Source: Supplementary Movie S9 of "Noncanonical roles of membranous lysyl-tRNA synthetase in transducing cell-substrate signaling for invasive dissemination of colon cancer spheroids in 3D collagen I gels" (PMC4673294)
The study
The authors embed spheroids of human colon cancer cells in 3D collagen I gels and film them, to test what lysyl-tRNA synthetase (KRS), an enzyme of protein synthesis that can also be found at the plasma membrane, does in the behaviour of cells in a tumour-like mass.

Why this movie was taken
It is one of a set comparing SW620 spheroids with control shRNA and with two stable KRS knockdown clones. This one should be clone shKRS#5; the match rests on file order, so another spheroid movie of the set is possible. Single panel, greyscale transmitted-light view with no fluorescent marker apparent; several round spheroids lie in 2 mg/ml collagen I. Imaging began about 3 h after embedding. The printed clock runs from 00:00 to 001:23:30, read as days:hours:minutes (about 47.5 h). The legend's frame interval is unclear ("every minute for 30 min", perhaps every 30 min). Scale bar 40 µm.

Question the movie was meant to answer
How do the spheroids and the cells at their edges behave over time in the collagen gel when KRS is knocked down?

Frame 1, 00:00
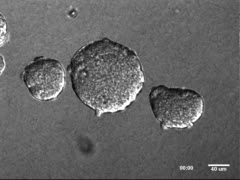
Colon cancer cells here are packed into small tumour-like balls, held together by cell-cell adhesion and cortical tension and surrounded by a fibrous collagen I matrix. In other work SW620 cells need E-cadherin to assemble spheroids at all (PMC5773514). To leave such a mass, a rim cell must loosen its junctions, grip collagen through integrins, extend actin-driven protrusions and pull itself through or remodel the fibres. KRS normally charges tRNA with lysine, but a membrane-bound pool has been reported to promote migration of colon cancer cells (PMC7073917). If the movie is matched correctly, KRS is depleted in these cells, and the test is whether their edges can still loosen and invade.

About 3 h after embedding, the spheroids are cohesive and have not dispersed. The largest, roughly 140 µm across, is nearly circular with a sharp border, as expected when adhesion and tension minimise surface, and individual cells cannot be resolved within it. A few blunt bumps and one short peg project from its rim, and the lobed neighbour carries similar knobs. These are probably rounded or loosely attached cells or blebs; a single frame cannot show whether any is an active protrusion. No strands or trails of cells enter the surrounding gel. In the control film of the same set, the first frame already shows a rough, grape-like mass with single cells outside it, so the tightness seen here was in place before filming began.

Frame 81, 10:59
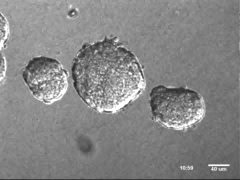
Over these 11 hours the spheroids stay cohesive while their rims are first smoothed and then roughened, so cell-cell adhesion still outweighs any pull into the collagen. No images cover 00:59 to 05:59, and across that gap the smaller round spheroid loses its surface flaps and the lobed neighbour its basal knobs, leaving smoother outlines. Cortical tension and cell contacts probably drew loose surface cells in, although some could have been shed unseen. The largest spheroid keeps its diameter, and its peg shrinks over the same gap to a low bump. That fits a loosely attached cell or bleb being reabsorbed, rather than the tip of an invading strand.

On the opposite rim, small knobs are present by 05:59, and a sharp spike stands out from about 10 h. Rim cells there are probably extending actin-driven protrusions or blebbing, though rounded cells being shed would look similar. The lobed neighbour gains finer beads, including one rounded body at its basal margin by 05:59. The smaller spheroid turns lumpy again by 10:59, with one bump toward the largest spheroid and another on its lower margin.

No cell is seen to leave, and no strand enters the gel. The control spheroid of this set keeps a loose, beaded surface through these hours, so the tight rims here are compatible with KRS knockdown favouring cohesion, but one film of each kind cannot prove it.

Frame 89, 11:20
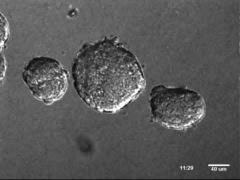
The spheroids barely change over this single half-hour step (the printed clock reads 11:29), and the cells stay bound in compact masses with no strand or single cell entering the collagen. The whole field darkens at once, gel included, so the darker cell masses reflect a change in illumination rather than in the cells.

The spike and knobs on the largest spheroid's rim keep their positions and nearly their shapes. Single blebs usually expand and retract within minutes in other cells, so this persistence favours anchored protrusions or rounded cells still attached to the rim, although blebs renewed at the same site between frames cannot be excluded. They do not lengthen, so they show no sign of pulling cells outward.

On the smaller round spheroid, a groove across the middle is now sharply drawn and divides it into two lobes, probably two cell groups meeting at a shared boundary or fold. One rounded bump at its lower margin also stands out slightly more. A rim cell may be bulging there, but the lower glare could make both features clearer.

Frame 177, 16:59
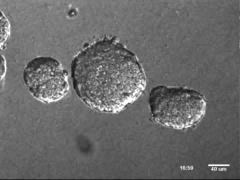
The cell masses still hold together as their surfaces are reshaped. On the smaller round spheroid, a rounded bulge at the lower margin flattens into the rim within about an hour, so it was a short-lived bulge or a rim cell pulled back in, not the start of an exit. Its bump facing the largest spheroid does the opposite: it rounds into a distinct ringed body by about 14 h and is still attached at 16:59, as a loosening rim cell or a stable bleb would be. The spheroid's area and outline hardly change, so it is not compacting, and the groove between its lobes persists to 16:29 and is only fainter at 16:59, possibly from a slight focus shift.

On the largest spheroid, a low shoulder becomes a distinct round knob by about 14 h and then stays put, while the older spike and its neighbouring knob persist without lengthening. In the flank facing the lobed neighbour, a short dark slit appears by 14:30 to 15:00 and remains, probably a boundary between surface cells or a shallow fold, and a small dark body becomes faintly visible just outside it by 16:59.

The lobed neighbour holds a small round body at its lower corner from about 12:30, still attached, and its far upper corner begins to draw out into a short point by 16:59. Rim activity remains uncoupled from invasion; KRS loss could contribute, but this movie alone cannot show it.

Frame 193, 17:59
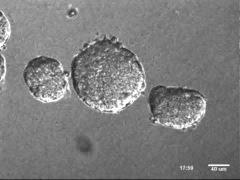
Rim cells are still rearranging without leaving the masses, and most of the change falls in the last half hour. On the smaller round spheroid, the ringed bump facing the largest spheroid projects further into the narrow gap, while a faint streak appears along the margin below it. A rim cell is probably bulging out or loosening from its neighbours there, although a large bleb is possible. The streak could be a thin protrusion or tensioned collagen, and contact between the two spheroids is not clear.

On the largest spheroid, a shoulder beside the older knob becomes more distinct and a rounded bulge appears on the flank facing the lobed neighbour, while the spike stays put. Just below that bulge, the small dark body outside the rim is clearer and has not moved. The field brightens at the same time, so some of this sharper relief may be optical.

The groove in the smaller spheroid is clear again, so its two lobes remain distinct. No cell has detached or entered the gel as a strand.

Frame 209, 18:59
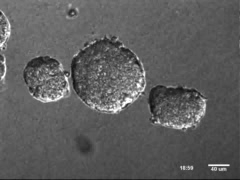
The rim cells keep remodelling locally while the masses stay cohesive, with protrusions forming and withdrawing but no cell pulling free. On the lobed neighbour, a pointed edge at the far upper corner becomes a little longer and sharper by 18:29 and is still there at 18:59. A rim cell is probably extending an actin-based protrusion along the surface, although the dimmer field at the end exaggerates its contrast.

On the largest spheroid, the bulge facing that neighbour flattens back into the rim, as expected for a transient bleb or a cell drawn in by its neighbours. By 18:59 bright patches stand out along this flank, one beside the older dark slit, as if surface cells there were rounding against each other. The long-lived spike looks slightly shorter and blunter, so it is not leading cells outward.

The smaller spheroid keeps its rounded bump in the gap, and the faint streak below now reads as a smooth bulge of the margin. This makes a spreading or bulging rim cell more likely than tensioned collagen. Its groove remains, so the lobes have not visibly merged.

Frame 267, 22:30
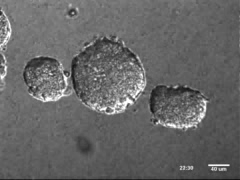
The masses stay cohesive, but some rim cells are bulging further from their neighbours. On the smaller spheroid, the smooth margin below the persistent gap-facing bump swells slowly from about 20:29 and by 21:29 is a rounded, translucent lobe, still attached at 22:30. Growth over hours fits a swelling or loosening rim cell better than an ordinary minutes-long bleb, although a large stable bleb or fluid-filled blister is possible. The groove fades, which is weak evidence for lobe merging because it has faded before.

On the largest spheroid, the slit in the flank facing the lobed neighbour lengthens by 19:29 to 20:29 into a dark cleft reaching the margin beside a bright patch. It stays there to 22:30 without opening, as a boundary between neighbouring surface cells or a fold would. The lower rim becomes lumpier by 21:59, and a distinct round body stands out there at 22:30. This could be a cell rounding for mitosis, dying or being extruded; no division is visible. The old spike has subsided to a low peak.

The lobed neighbour's pointed edge lengthens slightly and its lower knob looks more separate, but neither leads a strand. A small dark speck appears in the gel below the largest spheroid by 21:29. Its size and lack of a visible path from the rim make debris or a fragment likelier than an escaped cell.

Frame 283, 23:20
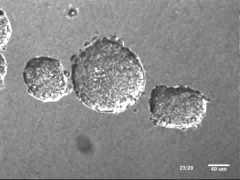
The rim cells keep bulging and being drawn back in, while one edge of the lobed neighbour reaches further into the collagen. Its pointed corner is sharper and longer by 23:00, and by 23:29 on the printed clock a faint line runs from its tip into the gel. A rim cell is probably extending a thin actin-based protrusion there, with the line being either its fine tip or a collagen fibre pulled taut. No cell body follows it.

On the largest spheroid, the round body at the lower rim is gone by 23:00, leaving a flattened margin. Such rapid loss, with no body released nearby, favours a large bleb or a temporarily rounded cell over extrusion; mitosis remains possible, but no daughters are resolved. On the shoulder facing the smaller spheroid, a rounded bulge emerges between 23:00 and 23:29. The cleft in the other flank is still present under brighter glare.

The smaller spheroid's translucent lobe loses its smooth outline and becomes more compact and textured, while the bump above it persists. This suggests a deformable bleb or rim cell being reshaped rather than a rigid blister. The speck in the gel stays put, weakening the case for a migrating cell.

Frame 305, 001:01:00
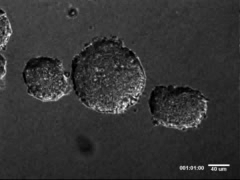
The rim cells keep cycling between protrusion and withdrawal, and the lobed neighbour's most promising edge loses ground. The faint line ahead of its pointed corner is gone by 23:59. The corner itself still reaches out at 24:29 and is a shorter stub only at 25:00, though the darkened final field could hide its finest part. A thin protrusion that failed to hold the collagen and retracted probably explains this better than a lasting taut fibre, and no cell body advanced behind it.

The knob at the same mass's lower corner becomes rounder and more separate by about 24:30 but stays attached, as expected for a loosening or rounded rim cell or a dying one. A curved boundary across its upper part is also clearer then, probably a fold between lobes, or a slight change in focus.

On the largest spheroid, the shoulder bulge facing the smaller spheroid sinks back by about 24:30, while the smaller one's gap-facing bump persists. Inside the largest mass, a small cluster of bright spots strengthens; these may be refractile bodies such as dying cells, although focus also changes such spots. A small speck above its rim shifts by only a few micrometres between 23:59 and 25:00, with no visible path from the mass, so it is not evidence of escape. Adhesion still holds each mass together.

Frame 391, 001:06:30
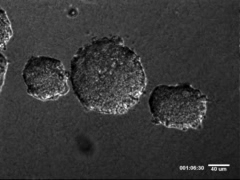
The rim cells become more active over these 5.5 hours, yet adhesion still holds each mass together. On the largest spheroid, the upper rim breaks into a more distinct row of rounded knobs by about 29:00, and the once-smooth flank toward the lobed neighbour becomes beaded around the persisting cleft. Rim cells there are probably blebbing, rounding up or loosening from neighbours; shedding of dying cells could look similar. Inside the mass, one bright spot is strongest near 26:30, then shifts by roughly 10 µm and weakens by 30:30. Such slow displacement fits a refractile body carried by rearranging cells, though nothing identifies it as a dying one.

The lobed neighbour's pointed corner is at its shortest near 26:29 and again has a faint line running into the gel by 30:00 to 30:30. This fits repeated probing by a thin actin-based protrusion, or a collagen fibre coming back into focus. Its opposite lower corner also becomes angular, with rounded bodies at the edge, but no strand follows. The curved boundary disappears by 26:29, favouring a focus-dependent fold.

The smaller spheroid's lower lobe regains its smooth, translucent outline, supporting a deformable bleb or swollen rim cell. A partly visible mass at the field edge stretches into a pointed outline, by spreading or moving, and the speck below the largest spheroid vanishes without evidence of migration.

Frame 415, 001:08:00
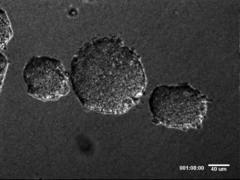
Cells at the rims keep shifting locally while adhesion holds every mass together. The clearest change is on the largest spheroid's flank facing the lobed neighbour, where the cleft that has lain there for hours broadens and darkens beside a brighter, rounded patch by 31:30. Its fixed position through many hours favours a lasting boundary between rim cells or lobes, with the cells beside it now rounding up; a surface fold or a dying, refractile cell could look similar. Nothing separates along it. Just outside this flank, the small dark body keeps its place and a second, fainter one is visible from 31:00, neither with a track showing that it left the rim.

Nearby, a rounded body in the lower rim is no longer distinct and the margin is more evenly beaded, while the row of knobs along the upper rim persists, as attached rounded cells or renewed blebs would.

The lobed neighbour's pointed corner keeps its projection, which looks darker and more definite close to the edge. Its persistence favours a protrusion anchored in collagen, or a fibre held there, but no cell body moves along it. The smaller spheroid's translucent lobe and gap-facing bump remain, so neither is a brief bleb.

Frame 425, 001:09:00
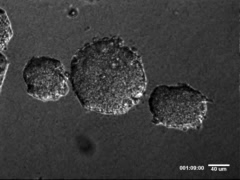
The rim cells make only small adjustments in this hour, and adhesion keeps every mass intact. On the largest spheroid, the cleft on the flank toward the lobed neighbour now reads more as the curved edge of a rounded body beside the bright patch. This modestly favours a rim cell rounding up over a simple fold, though a dying cell would look similar and nothing separates there. The row of knobs above it stays in place.

The smaller spheroid's translucent lobe draws in slightly and looks more textured, as a deformable bleb or rim cell would, while its gap-facing bump remains. The lobed neighbour's projection holds its position without a cell body following, so its grip, if it is one, still produces no visible advance.

A small speck becomes distinct in the gel above the largest spheroid, after a fainter trace half an hour earlier. With no visible path from the rim, drifting debris or a fragment coming into focus is likelier than an escaping cell.

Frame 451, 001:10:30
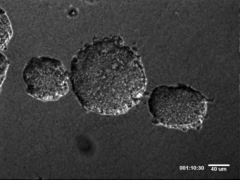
The gap between the largest spheroid and the lobed neighbour is narrowing as their rims bulge, but adhesion still holds both masses together. Beside the bright patch on the largest spheroid, the dark body that has stood just outside the rim for many hours now nearly bridges the remaining gap, and by 34:00 to 34:30 a bright band lies along it toward the neighbour. It has scarcely moved while the rim grew out to meet it, so a body held in the collagen or a short anchored protrusion is likelier than a freshly formed bleb. Whether it touches the neighbour, or which mass it belongs to, is unclear.

Below the bright patch, the rounded body's curved edge breaks up into ordinary beaded margin, which weakens the earlier reading of a stably rounding cell there, while the cleft itself remains. A change in focus may contribute, as the interior texture shifts too. Along the upper flank a knob stands out more separately, yet stays attached.

The neighbour's projection persists with no cell body following, and knobs along its lower rim look rounder. The speck above the largest spheroid disappears, again favouring drifting or defocused debris over an escaping cell.

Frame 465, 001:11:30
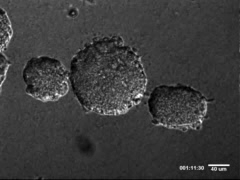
The surface cells are still reorganising while adhesion keeps every mass whole. Beneath the row of knobs on the largest spheroid, a curved dark boundary emerges by 35:00 and by 35:30 outlines a cap-like patch. A group of surface cells may be bulging as a unit or loosening from deeper neighbours, but a shallow fold or slight focus shift would look similar. The knobs above it barely move, so the patch is not advancing into collagen.

The smaller spheroid's translucent lobe again becomes smooth and rounded, supporting repeated swelling and reshaping of a deformable bleb or rim cell. The dark body between the largest spheroid and the lobed neighbour, the bright band beside it and the fainter speck below all keep their places. Such stillness argues against brief blebs and against cells crawling across the gap.

The neighbour's thin projection is straighter and more distinct, and a tiny point sharpens on a mass at the field edge. Both fit local probing of the matrix, yet no cell body follows.

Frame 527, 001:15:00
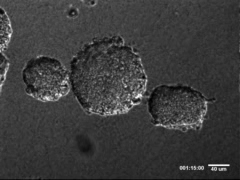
The cells keep probing the collagen from fixed sites without moving out along their protrusions. The lobed neighbour's thin projection curves by about 36:30, and by 39:00 it has a thickened, knob-like tip and is roughly 15 µm long. A free tip that bends and thickens favours an actin-based cell protrusion over a taut collagen fibre, although its base stays put and no cell body follows. Other probes fail: the small point on the mass at the field edge is blunted by 39:00, and a short spike on the largest spheroid's lower margin is drawn in by about 37:00.

The curved boundary beneath the largest spheroid's knobs fades by about 37:30 while the knobs stay put, so the cap was more likely a shallow fold or focus effect than cells bulging as a unit. The dark cleft beside the bright patch sharpens at the same time, so focus may contribute there too.

On the smaller spheroid, the long-lived bump toward the largest spheroid loses its ringed outline by about 36:30, as if drawn in or pressed against the approaching rim, while its lobe becomes textured. On the side away from the gap, a dark knob at the lower margin rounds up by about 38:30 and stays attached, probably another loosening rim cell or bleb. Adhesion still holds every mass together.

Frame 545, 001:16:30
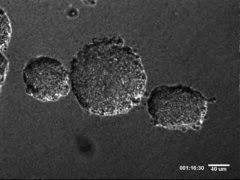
The rim cells keep reshaping in place, and the lobed neighbour still probes the collagen without advancing. Its thin projection keeps its base and length through 40:30, while the tip becomes more bulbous. A swollen end on a stationary stalk fits a stalled or partly withdrawing actin-based protrusion, although a small body stuck to the tip could look the same. At this mass's lower corner, the angular edge gives way to rounded knobs, as if a small protrusion had been drawn in or rim cells had rounded up.

On the largest spheroid, the bright patch shrinks by about 40:00, and the dark cleft beside it is shorter and rounder by 40:30. Because the cleft never opened into a separation, this looks more like local surface reshaping, or a focus change, than a cell leaving. The upper flank facing the smaller spheroid becomes more beaded, so blebbing or cell rounding may be spreading there. The knob in the gap toward the neighbour is clearer but stays put. Every mass remains cohesive.

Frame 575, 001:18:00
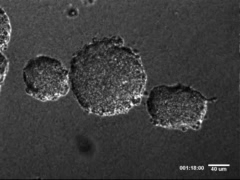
The rim cells keep trading bulges for smoother margin while adhesion holds every mass whole. The largest spheroid's upper flank, facing the smaller one, loses much of its beading by about 41:30, so blebbing or cell rounding was not spreading steadily there as suggested earlier. Cortical tension and neighbour adhesion probably drew those bulges back in, although focus may soften them too. The row of knobs at its top stays put. Inside this mass, two bright spots strengthen from about 41:00, as refractile bodies or a focus change would.

On the smaller spheroid, a dark, rounded bump is distinct again above the deformable lobe, close to where the earlier gap-facing bump stood. The same rim cell or bleb has probably rounded up again rather than a new one forming. The lobed neighbour's upper margin turns more uneven, with a small peak beside a shallow dip, and the knobs at its lower corner stand out more but remain attached.

Its thin projection keeps its base and reach while the tip becomes less bulbous. A tip that reshapes on a fixed stalk fits local actin remodelling better than a body stuck there, but it still brings no cell outward.

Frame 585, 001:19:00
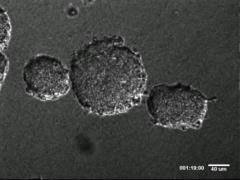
The surface cells are still reshaping in place, and adhesion keeps every mass whole through this hour. On the largest spheroid, a small dark knob stands out at the upper shoulder facing the smaller one by 42:30, and by 43:00 that stretch of rim is rougher. Blebbing or cell rounding has probably resumed there after the earlier smoothing, so this flank seems to cycle between bulging and withdrawal. In its lower rim, a curved outline appears by 42:30 and persists, as a rounding cell or a shallow fold would.

Toward the lobed neighbour, the dark cleft is slightly paler at 42:30 but still present at 43:00 as a rounded dark patch ringed by bright margin. It has stayed closed for so long that a lasting boundary or fold between rim cells is likelier than a cell separating. The dark body in the gap and the bright band beside it also remain; the band could be a short link to the rim or only the lit side of the same body. The neighbour's thin projection keeps its base and reach, and no cell body follows it.

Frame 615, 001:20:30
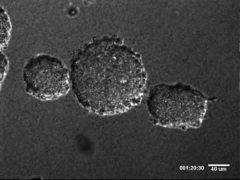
The rim cells are bulging more on the largest spheroid's upper side, while adhesion still keeps every mass whole. Most of the change falls between 43:30 and 44:00. The shoulder facing the smaller spheroid breaks into a chain of small round knobs, and those in the top row become more separate. This supports the idea that this flank cycles between blebbing or cell rounding and withdrawal, although many details shift at once, so a small focus change probably adds to it. In the lower rim a dark rounded body becomes more distinct by 44:30. The two spots within the spheroid, already bright for a few hours, strengthen a little further; they could be refractile dying cells, but focus could do the same.

Elsewhere bulges are lost. The rounded body at the lobed neighbour's lower corner flattens into the margin, as if drawn back in, with no body released. The dark body in the gap and its bright band become fainter, so the band is weak evidence of attachment. The neighbour's thin projection keeps its base and reach while its tip looks slightly split, consistent with continued actin remodelling without cell advance.

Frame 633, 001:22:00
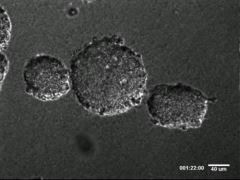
The rim cells of the largest spheroid are drawing some bulges back in while adhesion keeps every mass whole. By 46:00 the shoulder facing the smaller spheroid has lost much of its knobby chain and shows a smoother edge, and the flank toward the lobed neighbour is less beaded too. This continues the cycle of blebbing or cell rounding and withdrawal, probably driven by cortical tension, while the top row of knobs stays attached. The dark rounded body in the lower rim, by contrast, persists through the interval, as a rounded or bulging cell might.

Inside this spheroid, the two bright spots persist and a third, smaller one appears by 45:30. Their persistence makes refractile bodies, perhaps dying cells, somewhat more likely than a passing focus change, but nothing here identifies death.

The neighbour's thin projection keeps its base and reach while its split tip becomes blunter, so local actin remodelling probably continues there without any cell body advancing into the collagen.

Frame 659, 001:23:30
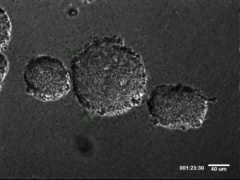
The surface cells end the movie still remodelling in place, with adhesion holding every mass whole. At 47.5 h the dark rounded body in the largest spheroid's lower rim is still distinct, as is the old cleft in the flank facing the lobed neighbour. Both therefore look like rounded cells or boundaries held within the rim rather than cells on their way out, and the top row of knobs stays attached too. At the lobed neighbour's lower corner a rounded, ringed body becomes distinct in the last half hour, as a rounding rim cell or bleb might.

The bright spots inside the largest spheroid weaken slightly, and the central one flattens. The field dims at the end too, so they remain weak evidence of dying cells. The neighbour's thin projection keeps its base and reach but its tip is slimmer, fitting continued actin remodelling without traction enough to draw a cell out.

Across the movie, rim cells bulge and probe but no strand or cell visibly invades. In the control film of this set, spikes ring the spheroid and spindle-shaped cells lie free in the gel well before this time, while the other knockdown film stays compact like this one. The contrast fits impaired dissemination after KRS knockdown, with one or a few spheroids per film and no rescue to make it firm.

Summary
These colon cancer cells form cohesive spheroids, held by cell-cell adhesion and cortical tension within collagen I. Escape would require rim cells to loosen junctions, grip the fibres and pull their bodies outward. At 00:00 the masses are compact with a few blunt bumps; by 05:59, after a 5 h gap in the images, their outlines are smoother and the largest spheroid's peg has shrunk to a low bump. Its opposite rim then carries knobs and, from about 10 h, a spike, which subsides by 22.5 h. By 29 h a row of attached bodies, probably blebs or rounded cells, stands there and persists to 47.5 h. Other bulges come and go over hours, as on the flank facing the smaller spheroid between about 40 and 46 h. A cleft in the opposite flank, present as a slit by 15 h, never opens. The lobed neighbour's corner starts to draw out near 17 h and sends a faint line into the gel by 23.5 h. It shortens to about 26.5 h, extends again by 30.5 h and is a bent, knob-tipped projection by 39 h. No cell body follows it, and every mass stays whole.

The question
The movie answers this well as description and partly as a test of KRS. The spheroids remain cohesive for 47.5 h, and their edge cells bulge, withdraw and occasionally probe collagen, but no strand or cell visibly invades. Comparing 05:59 with 18:59, 001:08:00 and 001:23:30 shows smooth rims becoming knobby without dispersal; 001:16:30 and 001:23:30 show the projection holding the same base. In the control film of the set, spikes appear from about 14 to 17 h, spindle-shaped cells lie at or beyond the edge by about 23 to 25 h, and a rim cell on a stalk comes away between about 33 and 39 h. The other knockdown clone stays compact and also grows a single stalled projection. That contrast fits impaired dissemination after KRS knockdown. It remains one or a few spheroids per film without rescue, the assignment to shKRS#5 is only probable, and one transmitted-light plane would miss escape above or below focus.

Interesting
First, the difference exists before filming: the control begins rough and grape-like, with single cells already outside, whereas these masses begin smooth. KRS loss may therefore tighten cohesion during spheroid assembly as well as weaken later migration; in other work SW620 spheroids depend on E-cadherin (PMC5773514). Confidence in the difference is moderate, since few spheroids are shown; the cause is open. E-cadherin staining, assembly time courses and KRS re-expression would separate these.

Second, the neighbour's projection persists for many hours, roughly 15 µm long, without cell advance. It may be an actin protrusion whose adhesions transmit too little force. I am moderately confident it is cellular, less so about traction. Live actin and paxillin labels and fibre-displacement imaging would test this. The stable knobs on the largest spheroid's upper side and the cleft in its flank likewise stay fixed while other bulges cycle; membrane and caspase reporters would show whether these are held, rounded or dying cells.

Third, the masses grow slowly. Their outlined areas rise by about 16 to 29%, or roughly 2 to 14% in width, mostly after 10 to 13 h, while the gaps between them narrow and specks in the gel barely move. This suggests slow growth or local spreading rather than gel contraction; reduced protein synthesis after KRS loss is one possibility. Confidence is low without volumes. Nuclear counts, EdU and puromycin labelling against controls and rescued cells would separate these.

